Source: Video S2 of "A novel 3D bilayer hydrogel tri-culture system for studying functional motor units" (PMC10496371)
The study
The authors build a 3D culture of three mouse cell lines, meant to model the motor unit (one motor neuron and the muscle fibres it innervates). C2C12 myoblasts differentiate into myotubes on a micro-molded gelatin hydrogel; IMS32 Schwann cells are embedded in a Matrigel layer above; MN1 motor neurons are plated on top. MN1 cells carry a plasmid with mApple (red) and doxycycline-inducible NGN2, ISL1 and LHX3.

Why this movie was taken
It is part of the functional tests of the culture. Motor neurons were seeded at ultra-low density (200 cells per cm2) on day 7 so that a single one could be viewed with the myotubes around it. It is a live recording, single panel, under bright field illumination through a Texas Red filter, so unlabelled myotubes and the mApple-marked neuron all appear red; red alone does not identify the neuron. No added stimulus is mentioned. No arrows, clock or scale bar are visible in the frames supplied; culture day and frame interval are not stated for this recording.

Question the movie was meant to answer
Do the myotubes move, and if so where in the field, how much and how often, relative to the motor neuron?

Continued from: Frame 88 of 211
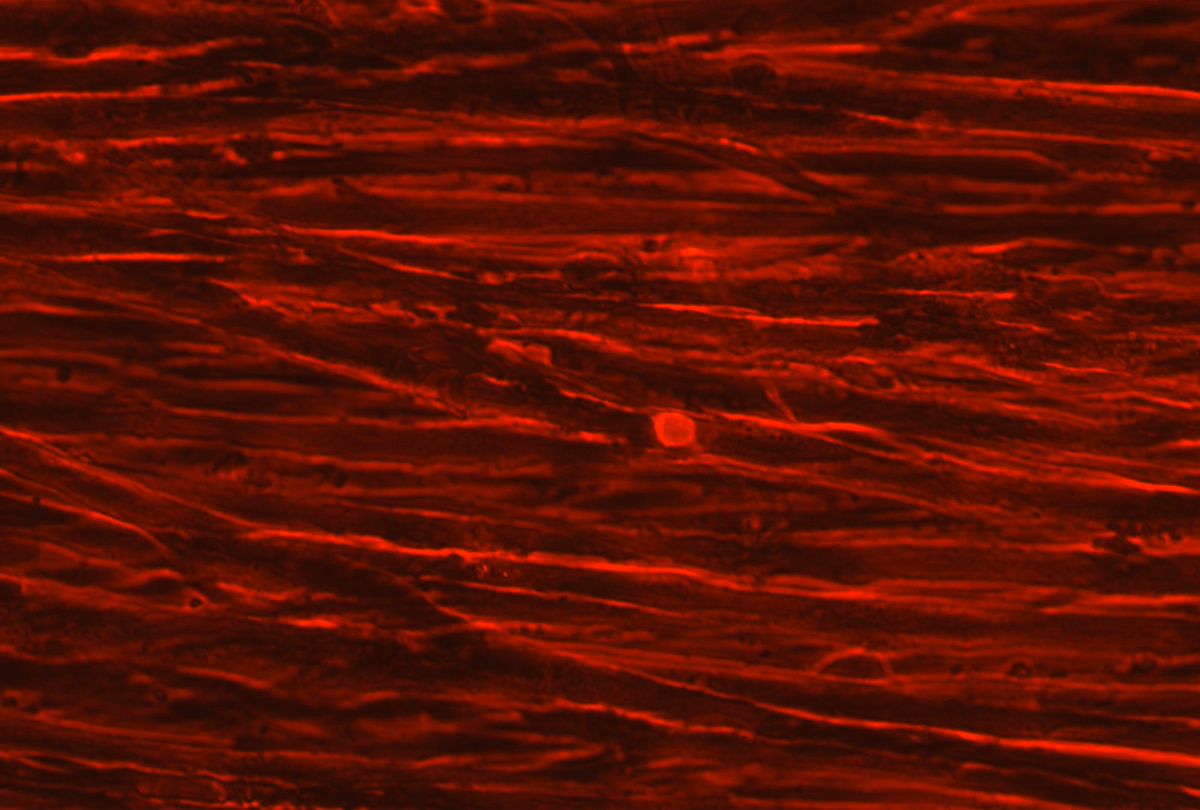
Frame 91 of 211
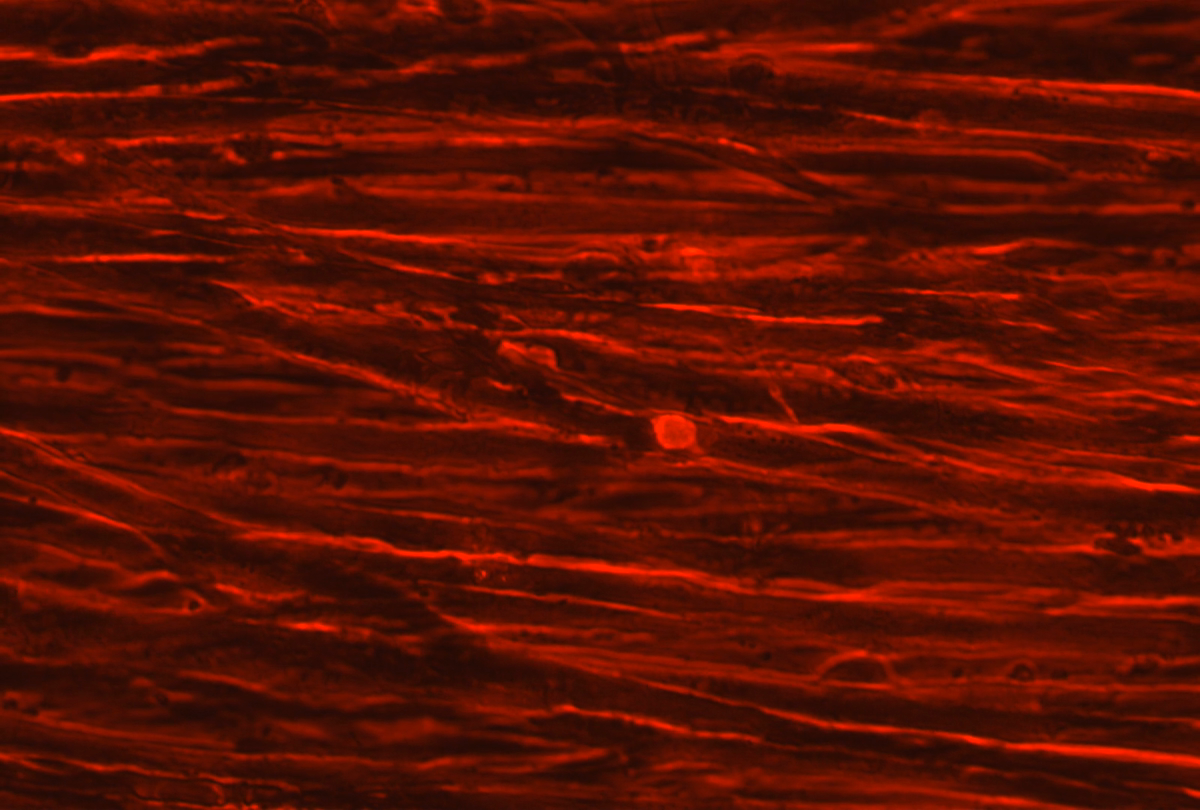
The larger twitch starts to relax, and the band above the soma has fired its own beat on top of it. The oblique fibres below and to the left of the soma hold most of their displacement through frame 90, then slip left and downward at 91, and the soma settles back with them. This brief hold and quick release resembles the first twitch at frames 25 to 29, as expected if calcium rises, persists briefly and is then pumped away.

The irregular cell moves rightward at frames 89 and 90, by about a seventh of the soma's width, and fibres at the band's far left move the same way. Recoil does not explain this, because the blunt fibre end stays fully drawn leftward through frame 90 and the slower group has not let go. It comes 14 frames after the band's pull at 75, when the next one was due, so it is probably that beat, partly cancelled by the opposing pull. Two independently timed contractions thus overlap in mechanically linked fibres, and the larger one has not blocked the smaller.

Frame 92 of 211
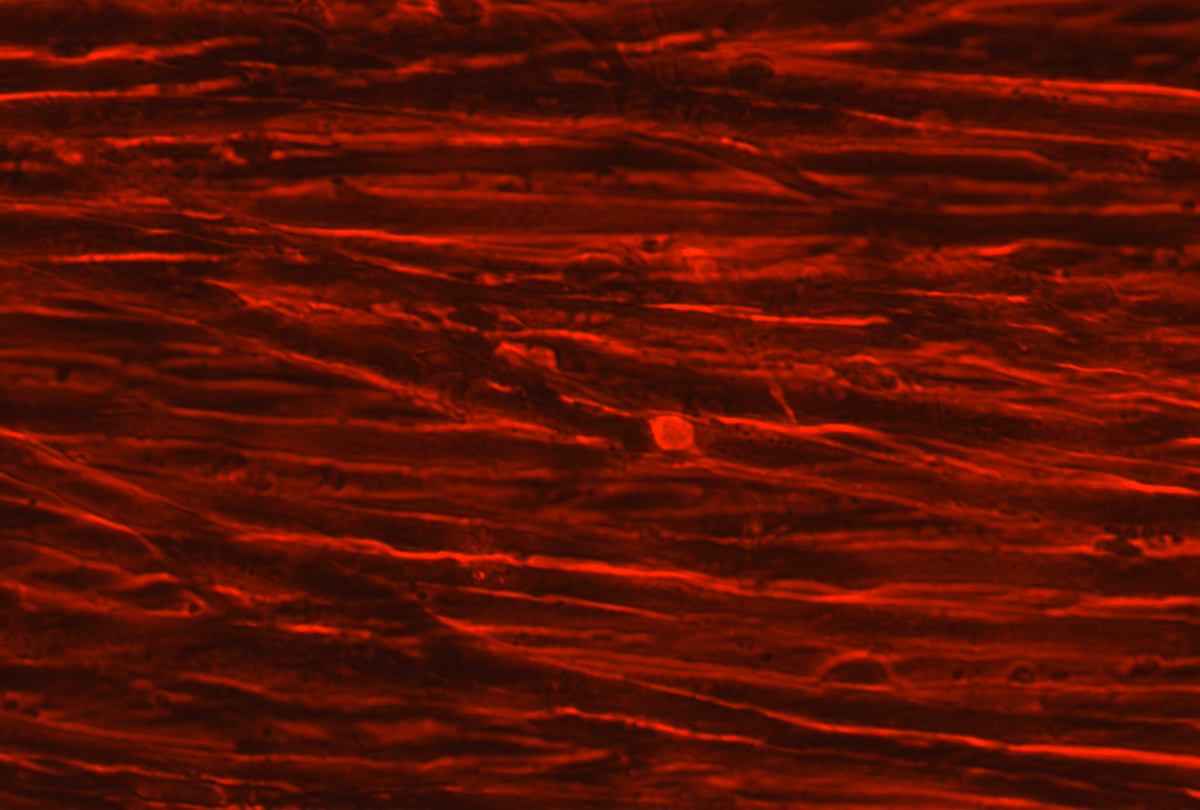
The slower group of myotubes is relaxing on its right side. The blunt fibre end above and to the right of the soma, which the twitch drew leftward, slides back rightward by about a seventh of the soma's width, and neighbouring fibres farther right go with it. The oblique fibres below and to the left, which let go a frame earlier, ease slightly left and down, and the soma is towed the same way. Ends that were drawn inward are now separating, as expected when cross-bridges detach and stretched gel and neighbours pull back.

The irregular cell eases slightly leftward while the blunt end goes right. Opposite movement suggests the band's overlapping beat is relaxing at the same time as the larger twitch. The step closely matches frames 29 to 30, at the same delay after the earlier large twitch, so the late release on the right looks like a repeatable feature of these fibres. The neuron shows no sign of driving it.

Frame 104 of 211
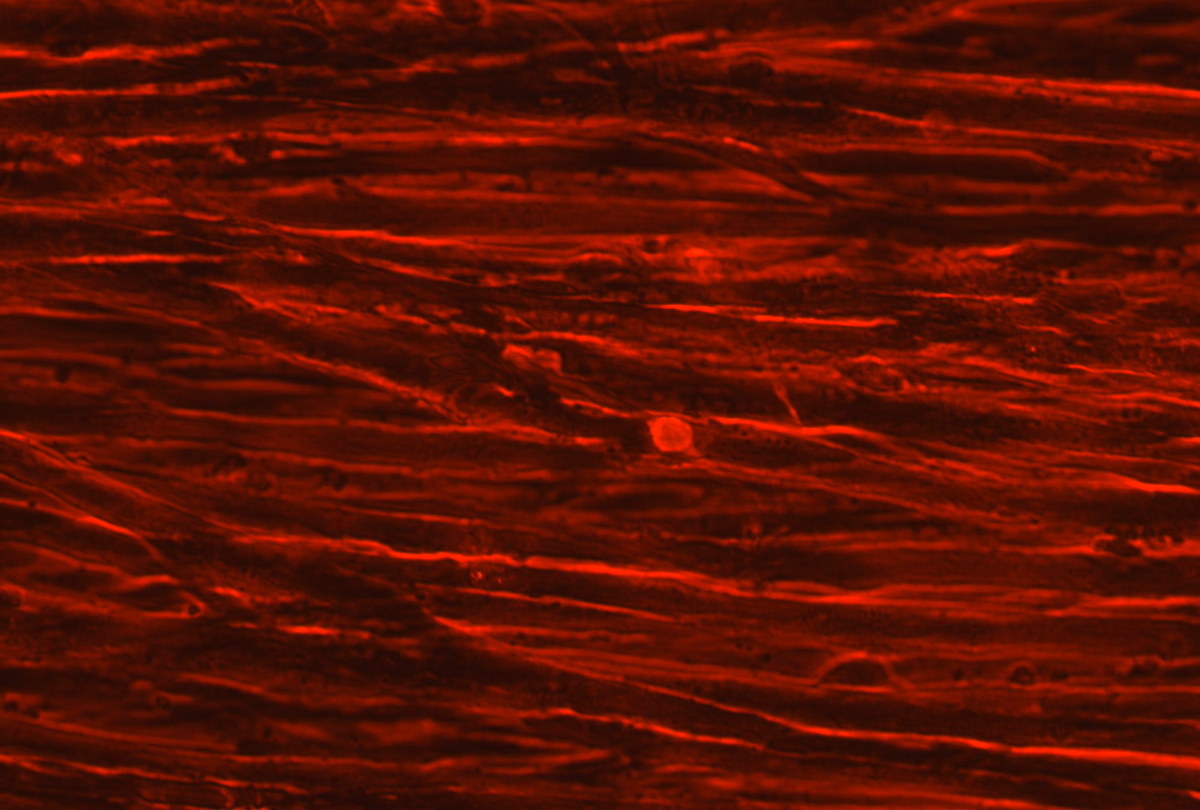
The band of myotubes above the soma beats again after a quiet stretch, and the larger twitch has not visibly reset its rhythm. The irregular cell eases leftward to about frame 95 and stays there through 102, then is pulled rightward by about a fifth of the soma's width by 104. The spur shifts less and the blunt fibre end hardly at all, the familiar pattern of this beat.

The leftward return after frame 92 is relaxation of the beat that overlapped the larger twitch near 89. That beat looked small, probably because the opposing fibres were pulling against it. Counting it, the band's intervals are about 14 and then 15 frames, so its timing is close to, and perhaps slightly longer than, the earlier 13. A nearly preserved rhythm favours separate calcium-release triggers in mechanically linked fibres.

The blunt end recovers nearly all of its travel by about 96, so the slower group has relaxed. The soma barely moves, giving no evidence of which cells pace the beat.

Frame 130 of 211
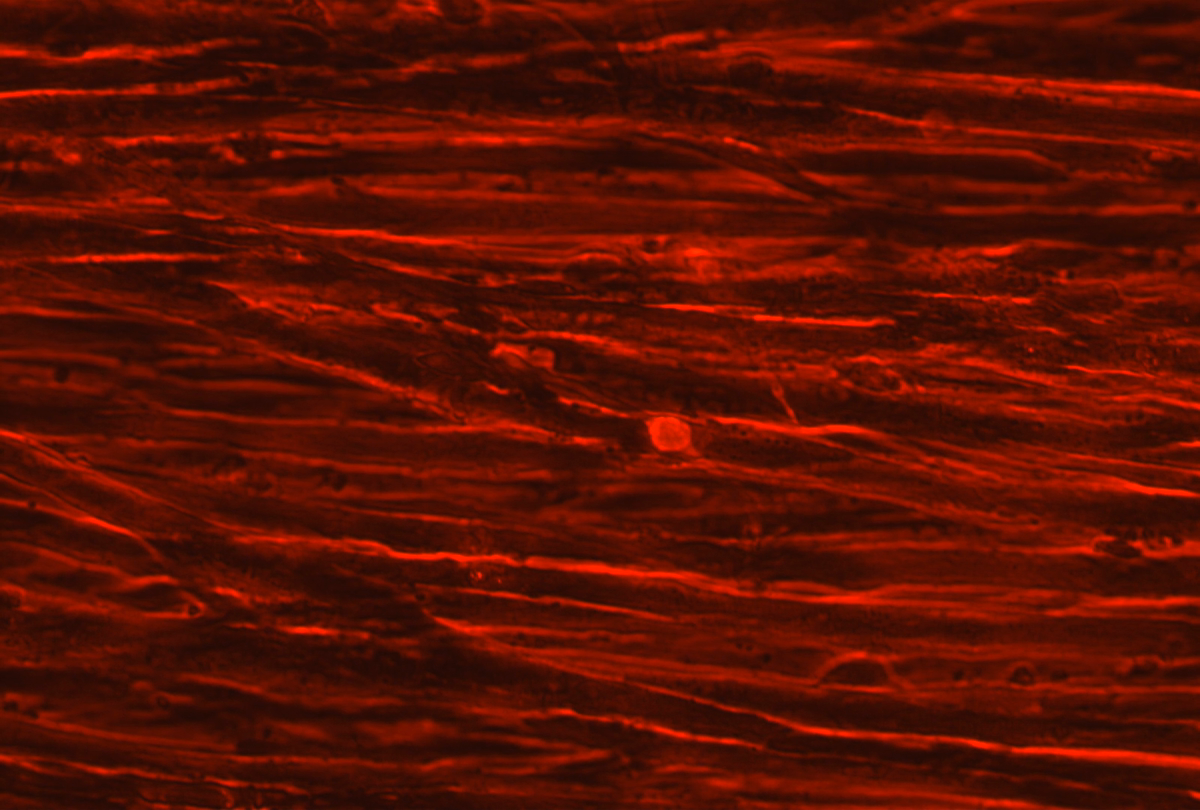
The myotube band above the soma relaxes, beats once more and relaxes again, on a slightly longer interval. The irregular cell is back at rest by about frame 111, is pulled rightward at 119 by about a fifth of the soma's width, and has returned by about 126. This interval is 15 to 16 frames, after about 15 and 14 before it and 13 at the start, so the beat is slowing gradually. Travel is unchanged, so pacing rather than force is changing. A pacing myotube probably takes longer to reach its next calcium release, though slower neuronal firing would also fit.

The thin fibre near the lower edge pulls at frames 106 and 122, each about three frames after the band. Its interval is 16 frames, as steady as before, so the two sites now beat at nearly the same rate. That could be chance, or weak coupling between them.

The blunt fibre end and lower oblique fibres show no large twitch. The soma moves only slightly with the band, consistent with towing.

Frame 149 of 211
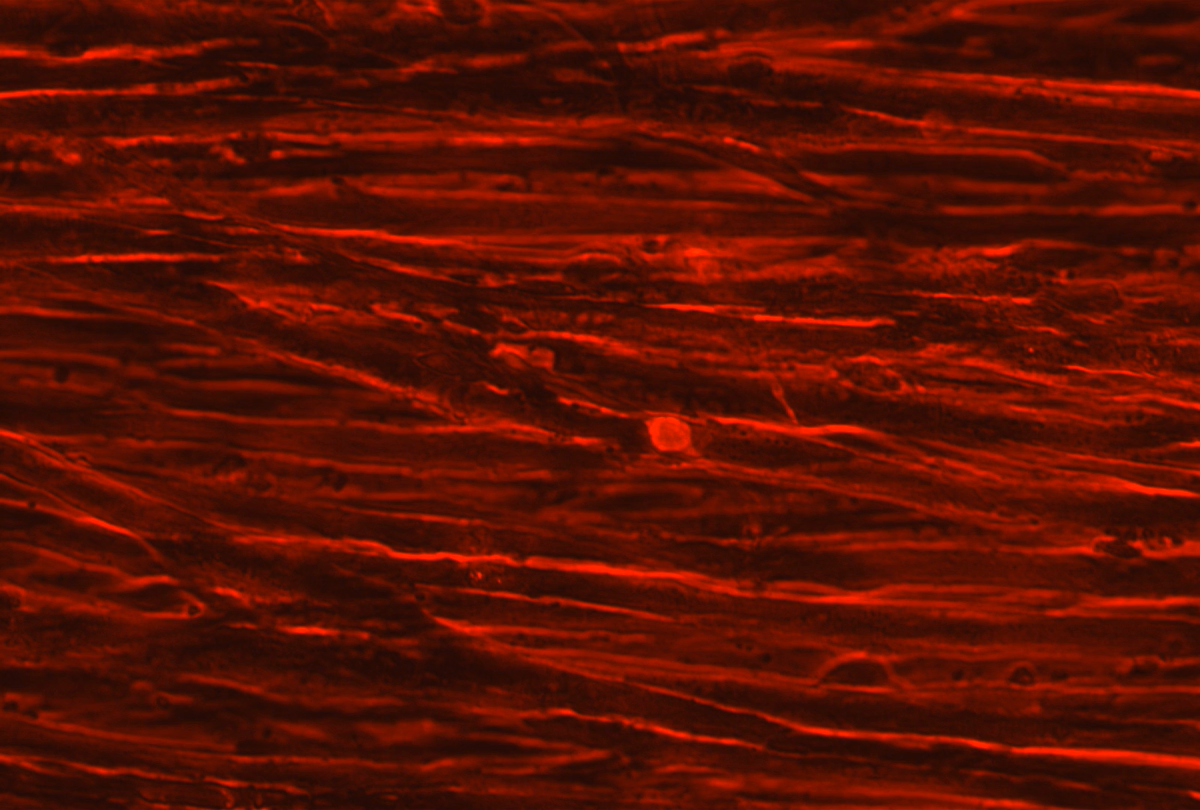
The myotube band above the soma fires one brief twitch and returns to rest, which the near match between frames 130 and 149 hides. The irregular cell is still at rest at 133, is pulled rightward from 134 by about a fifth of the soma's width, and has recoiled by about 140. Pull takes two frames and return about four, as expected if calcium is released quickly and then pumped back more slowly.

The band stays relaxed through 149. This beat came 15 frames after the last, so the intervals since frame 104 are 15 to 16 against 13 to 14 between the pulls at 9 and 75. The beat has slowed mildly without losing travel, so the change lies in pacing rather than force. The thin fibre near the lower edge pulls at 137, again three frames after the band and 15 after its own last pull.

The lower oblique fibres and the blunt fibre end show no large twitch. A strict 62-frame repeat would start one about now, and it has not appeared. The soma barely moves, so its role stays open.

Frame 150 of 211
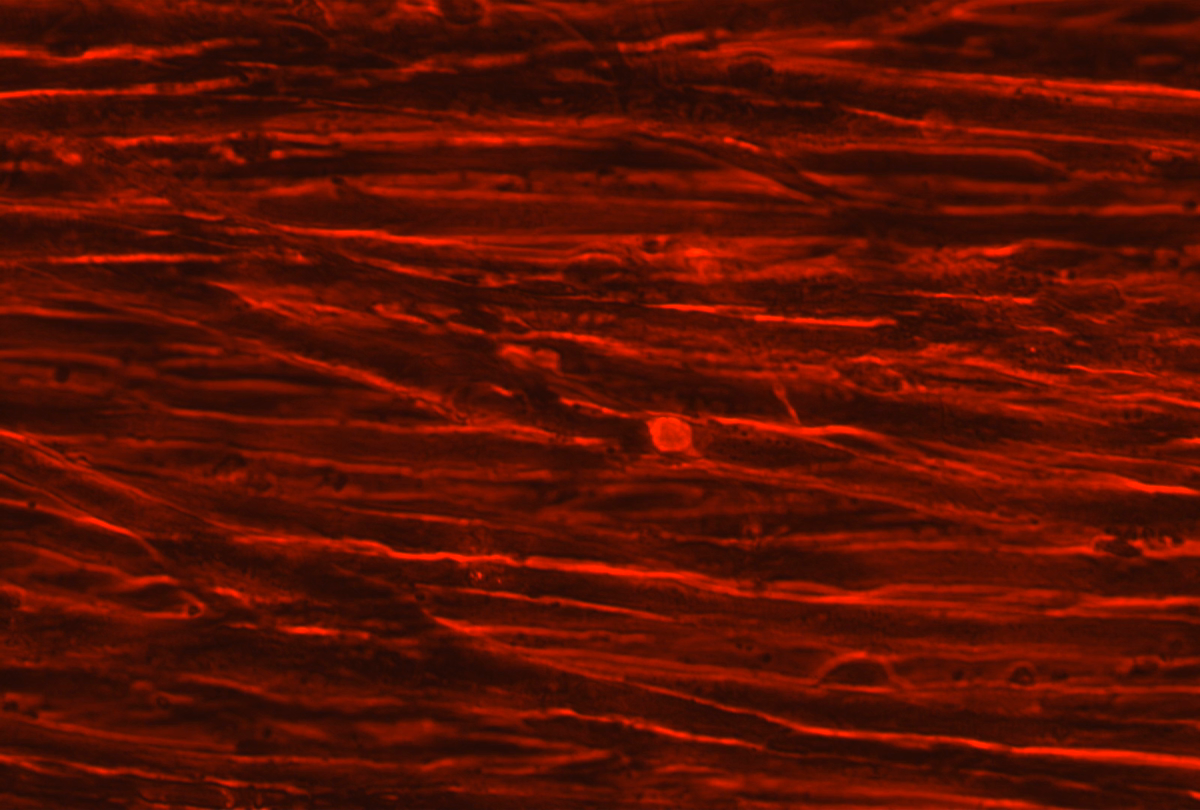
The myotube band above the soma is starting its next regular beat. After resting through frame 149, the irregular cell and the fragment just below it move rightward by about an eighth of the soma's width. That is roughly half the usual travel, so myosin is probably just beginning to take up tension as calcium rises, though a single step cannot rule out a weak beat. The spur follows much less, and the blunt fibre end hardly moves.

This pattern also argues against the overdue slow twitch, which would draw the irregular cell and blunt end leftward and the lower oblique fibres rightward; those fibres stay still.

Onset here is well timed, and the three intervals since the pull near 104 average about 15 to 16 frames, against 13 to 14.5 between 35 and 78. If no beats were missed, this strengthens the case for mild slowing of the pacing. The soma barely shifts, so whether muscle or neuron sets that pace remains open.

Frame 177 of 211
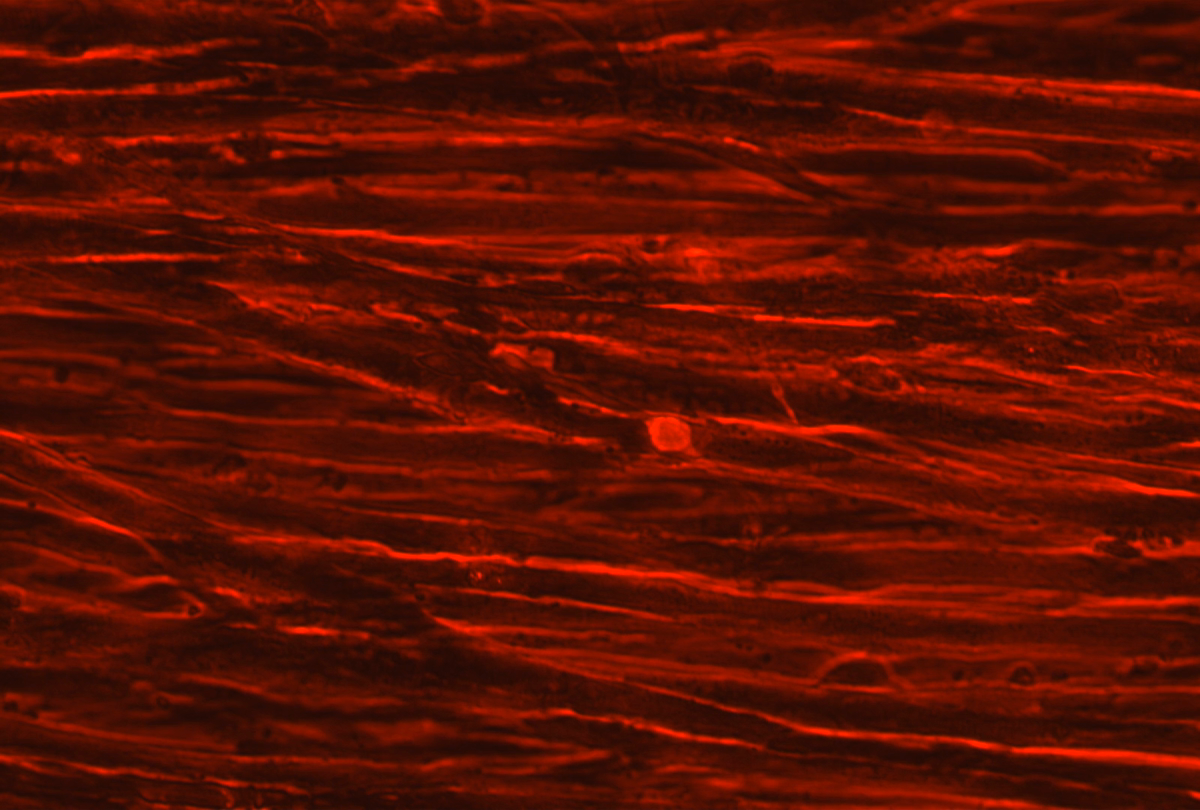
The myotube band above the soma completes its beat, relaxes, and then misses its next one. The irregular cell reaches its usual travel at frames 151 to 152, recoils by about 157 and stays at rest through 177. Contraction and relaxation run as before, so calcium release and reuptake seem intact.

The next beat was due near 165 or 166, and neither the irregular cell nor the rest of the band moves then. The pacing myotube, or a neuron driving it, has therefore failed to fire, after slowing mildly over the previous beats.

The thin fibre near the lower edge carries on, pulling near frames 153 and 168 at its usual interval of about 15 frames. Its small beat continues while the band is silent, so the two do not share one obligatory trigger and the culture as a whole has not stopped contracting. The blunt fibre end and lower oblique fibres show no large twitch, about 90 frames after the last, so 62 frames is not a fixed period for it. The soma hardly moves while the band is quiet, consistent with passive towing.

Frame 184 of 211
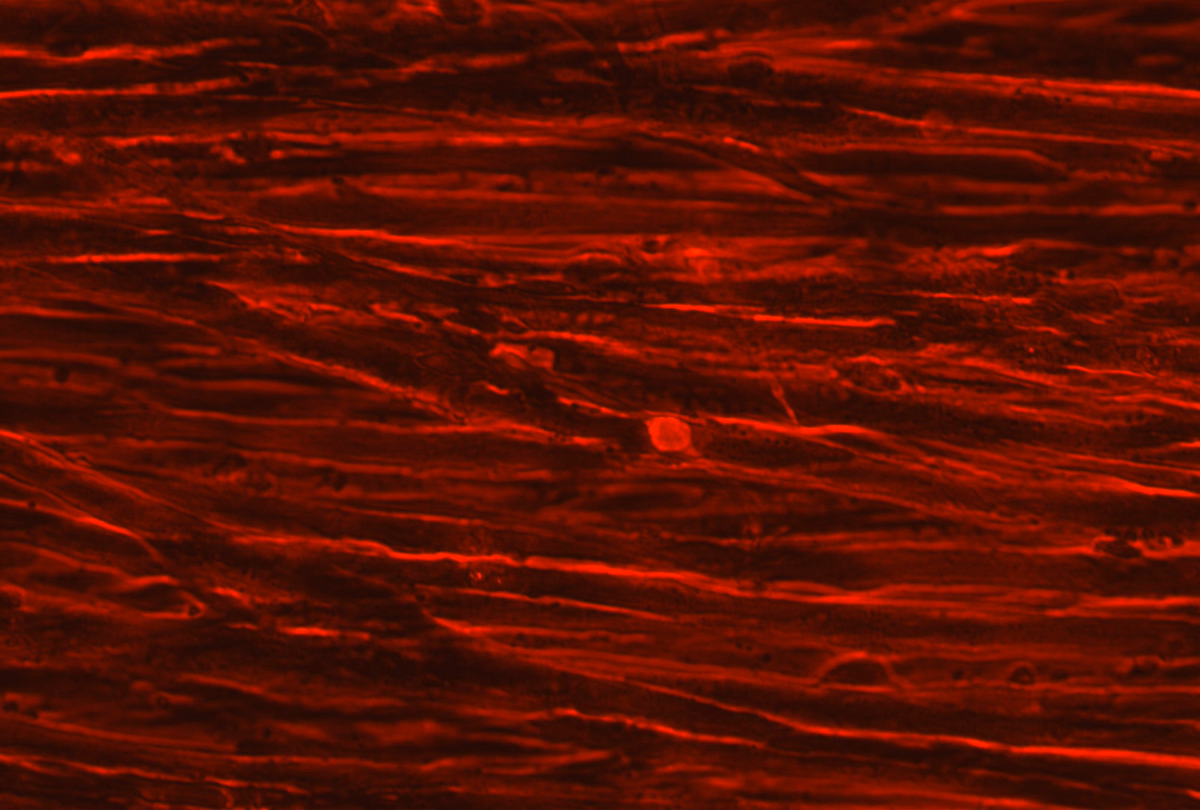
The band above the soma stays silent, while the thin fibre near the lower edge beats again. The irregular cell, spur and blunt fibre end hold their relaxed positions from frame 177 to 184. At 183 the lower fibre makes its usual small pull, 15 frames after the last, and nudges only its neighbours.

After the pull at 150, the band should have fired near 166 and again near 181 or 182; it did neither, so its pacing has paused rather than merely slowed. Its last twitch had normal travel and relaxed fully, so the fibres are probably failing to be triggered rather than losing the ability to contract. That could be a pacing myotube staying below threshold for calcium release, or a neuron that has stopped firing. The continued lower beat shows that conditions still allow contraction elsewhere in the same sheet, which makes a general failure unlikely. The unchanged soma cannot tell the remaining possibilities apart.

